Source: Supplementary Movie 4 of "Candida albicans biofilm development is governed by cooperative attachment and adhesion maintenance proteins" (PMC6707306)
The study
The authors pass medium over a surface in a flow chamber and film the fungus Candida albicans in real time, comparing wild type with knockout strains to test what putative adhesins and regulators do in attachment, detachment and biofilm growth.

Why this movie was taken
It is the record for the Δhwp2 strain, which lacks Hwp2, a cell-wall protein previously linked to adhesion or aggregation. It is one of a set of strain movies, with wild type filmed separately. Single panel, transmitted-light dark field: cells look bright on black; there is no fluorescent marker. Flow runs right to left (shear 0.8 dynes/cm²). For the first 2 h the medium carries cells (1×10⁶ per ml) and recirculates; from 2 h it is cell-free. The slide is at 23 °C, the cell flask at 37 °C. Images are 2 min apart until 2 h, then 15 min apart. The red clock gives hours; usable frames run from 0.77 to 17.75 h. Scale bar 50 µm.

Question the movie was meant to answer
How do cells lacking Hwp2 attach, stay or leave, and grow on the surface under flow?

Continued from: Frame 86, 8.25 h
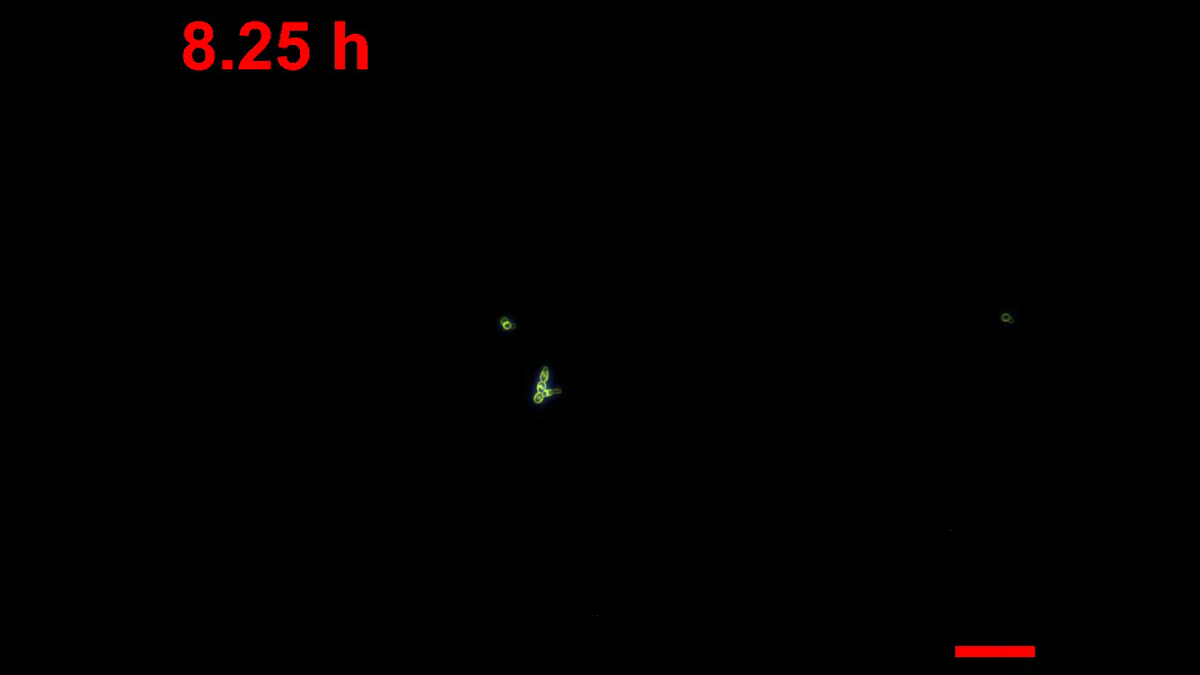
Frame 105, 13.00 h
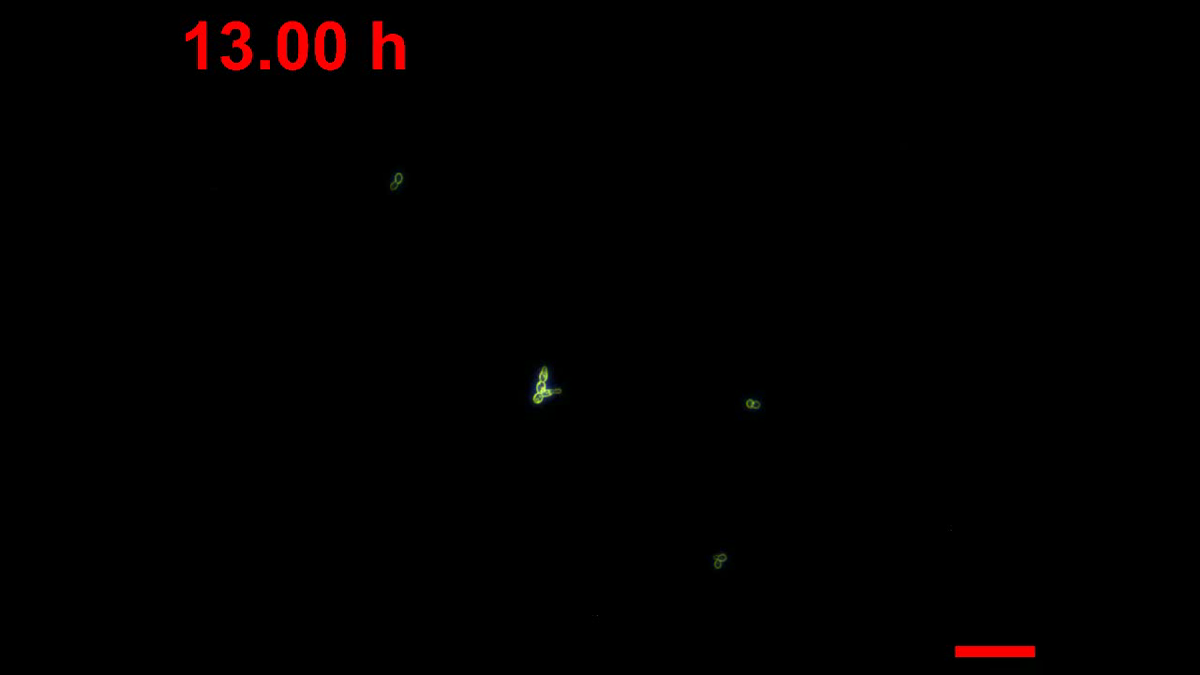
The Hwp2-lacking cells keep cycling through attachment, budding and loss while the central group alone persists. Of the two units seen at 8.25 h, the downstream one enlarges its buds and is gone by 9.00 h. The far-upstream one's small bud grows to nearly the mother's size by 9.00 h, so cells divide here while attached. A branched group about 23 µm long appears far downstream by 9.00 h and scatters more by 9.75 h, as a small new bud forms and its downstream cells overlap. Both are gone by 10.00 h, the same interval in which another unit lands upstream of the central group; that one leaves by 10.75 h.

At 10.75 h a cell with a small bud settles and stays. Its bud reaches full size by about 12 h and a third lobe starts near 12.75 h; its area doubles by 13.00 h, when two more budded pairs appear together. Most arrivals are budded yeast, suggesting that cells upstream still divide and shed daughters. In other work, biofilms also disperse mainly yeast (PMC2847914).

The central group shows no resolvable growth over 4.75 h. Its cells may be arrested or dead, so its firm hold may not require active growth.

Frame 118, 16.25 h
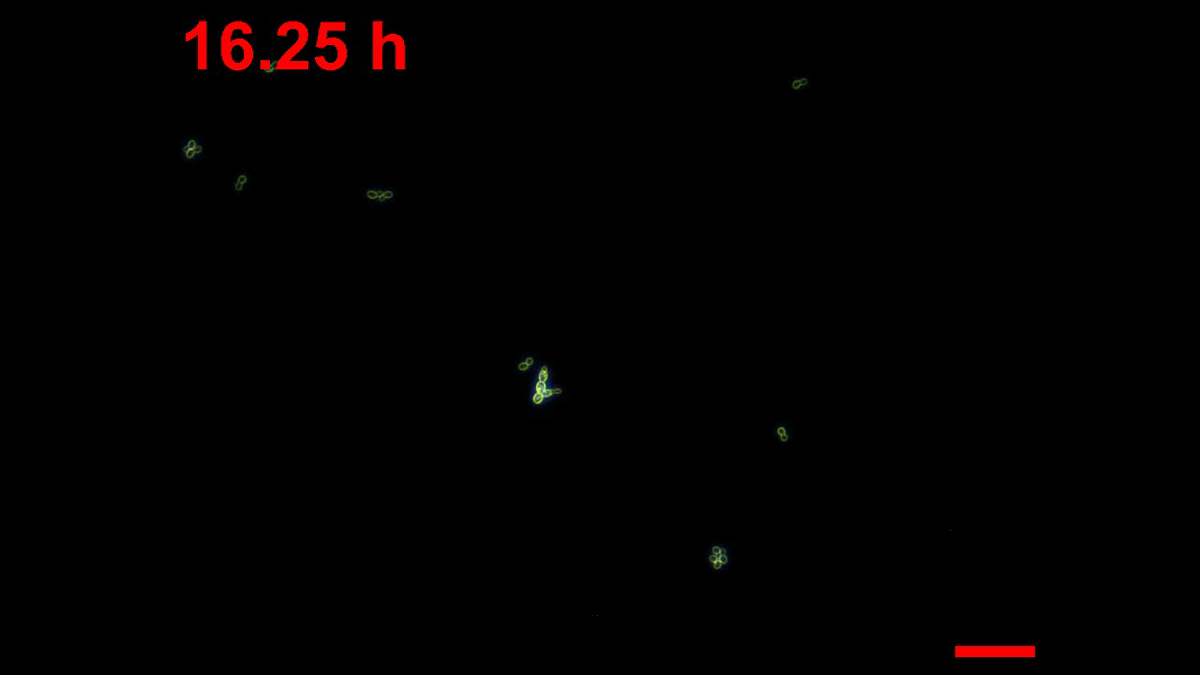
The Hwp2-lacking cells turn one attached cell into a small colony while other units slip, leave or arrive. The unit that landed at 10.75 h goes from three lobes at 13.00 h to about four by 14.50 h and roughly six by 16.25 h without leaving its site, by repeated budding with daughters staying joined. Its area doubles about every 3 h, so arrest or death remains the likelier reading of the unchanging central group.

The downstream pair buds to four cells by 14.25 h. By 14.50 h a four-cell chain lies about 14 µm farther downstream, turned along the flow: almost certainly the same cells after slipping or rolling. The upstream pair, which had also budded, is lost in that same interval.

Another burst comes between 16.00 and 16.25 h. Six budded units appear at once, one of them a four-cell cluster and one beside the central group; the downstream chain drops part of its cells, leaving about three plus a small bud, and a cell at the downstream edge of the field leaves. The coincidence suggests that one disturbance, or one shedding event upstream, freed and delivered cells together. All are yeast-like, with no hyphae; retention of the newcomers is untested.

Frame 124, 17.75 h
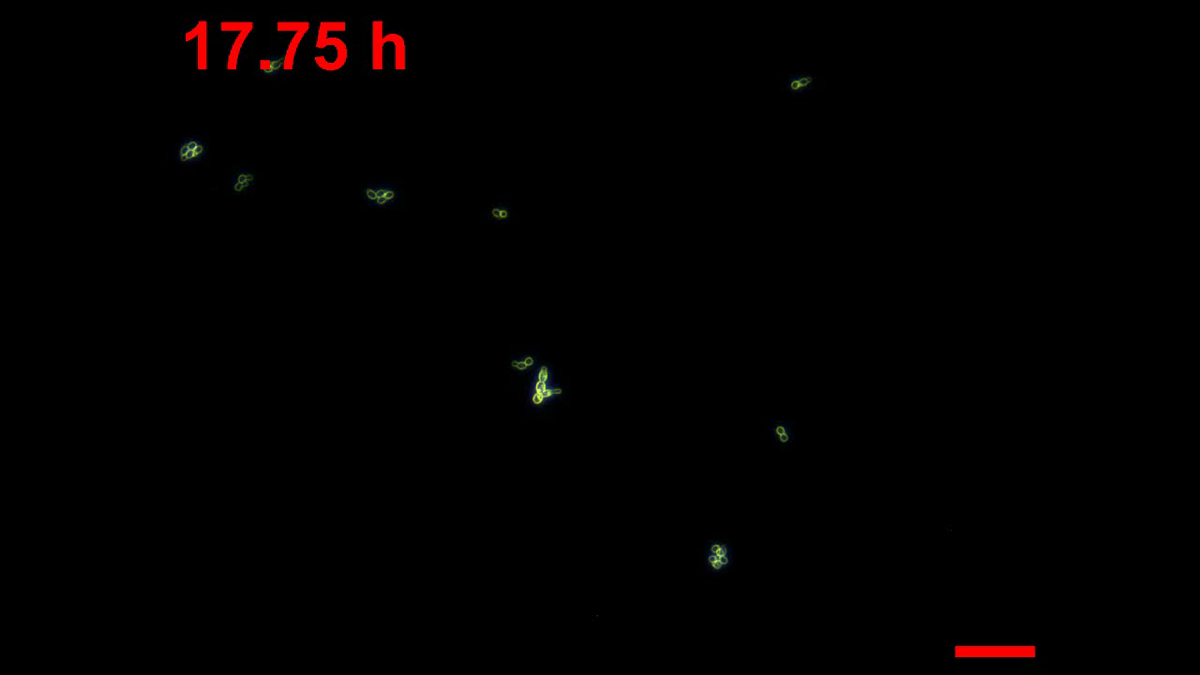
The Hwp2-lacking cells now hold and divide: all nine groups seen at 16.25 h are still attached, so the recent arrivals have passed a 1.5 h retention test, though earlier units held longer and still left.

Budding accounts for most of the new mass. In the three-cell chain, the small bud enlarges steadily to nearly full size. The far-downstream four-cell cluster gains about one or two cells, and its neighbouring pair grows a third lobe. The pair beside the central group also extends a bud and shifts slightly. The six-cell colony adds perhaps one overlapping cell. These units enlarge with doubling times of about 2–3 h, and similarly small wild-type units, measured the same way, do much the same, so growth is not where the strains differ.

One more budded pair appears by 17.75 h, downstream of the central group, probably shed upstream. The central group remains unchanged, as expected if its cells are arrested or dead.

At the last usable frame, ten small, separate groups remain, the dividing ones yeast-like. The wild-type film at this time has about 57 times as much attached area, in large merged colonies, also without a hyphal network. The poor colonisation is therefore specific to this strain's film, but the missing hyphae are not.

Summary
*Candida albicans* colonises by a balance of capture, hold, division and shedding under flow; without Hwp2, capture is so rare that the balance stayed near zero for hours. During seeding, suspended cells kept passing, but only a few groups, already joined, settled; several left whole within minutes to about an hour, one just after another clump caught on it (1.50–1.53 h). After the supply stopped, attached cells budded, but loss dominated: the central group shed its rounded cells between 4.25 and 4.75 h, a downstream chain left by 4.50 h, and the rest of that cluster, still budding, was gone by 6.50 h. The central elongated group then stood alone until 8.00 h.

From 8.25 h, budded yeast arrived in cell-free medium, probably shed upstream; they divided, and many left again. One unit that landed at 10.75 h grew to about six cells by 16.25 h. Six units arrived together between 16.00 and 16.25 h; all nine groups then present held to 17.75 h, when there were ten, small and separate.

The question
Cells lacking Hwp2 can attach (0.27, 0.77, 1.47, 1.63, 2.00 h), so Hwp2 is not strictly required, but they do so far less than wild type. At 2.00 h the wild-type film shows about 66 attached groups against three, and at 17.75 h about 57 times as much attached area. Passing streaks are at least as frequent in the mutant film, so supply does not explain this. Nor does growth: attached units double in area about every 2–3 h in both. Most holds are temporary, failing at the surface (0.90, 1.73, 6.50 h) or between cells (4.50, 4.75, 5.50 h). Wild type also loses about a third of its attached area between 4.75 and 6.50 h, so early loss is not peculiar to the mutant, and too few mutant groups remain to compare rates. Wild type also ends as yeast, so the lack of hyphae is not an Hwp2 effect. Weak capture is thus the clearest difference. It is one field per strain; replicates and a strain with *HWP2* restored are needed. The authors say the film also represents Δeap1 and Δihd1, so the defect is not unique to Hwp2.

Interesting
The most persistent group does not grow. The central elongated cells keep the same outline, within about 7%, from 5.50 to 15.50 h, with no visible change to 17.75 h, while neighbours bud; the side-branch tip barely moves from 4.75 h. Contacts made in the first minutes may grip without continued growth. I am fairly sure of the persistence, unsure whether the cells are arrested or dead. A viability dye would test this.

Arrivals and losses come together. After 2 h those I could track fall in only 13 of 63 intervals, fewer than chance predicts, and one interval holds six arrivals and two losses. Flow pulses, passing clumps or sloughing upstream could each do this; no flow record shows which. Logging pressure with faster imaging would separate them.

Reseeding resumes hours after supply ends, with budded yeast. In a related flow system the returning medium passes a 0.22 µm filter, and wild-type colonies also start from cells detached upstream (PMC5715965). If this set-up is the same, cells growing upstream on the slide or in the tubing are the likely source, letting a weakly held population spread. Seeding only a labelled upstream patch would test it.

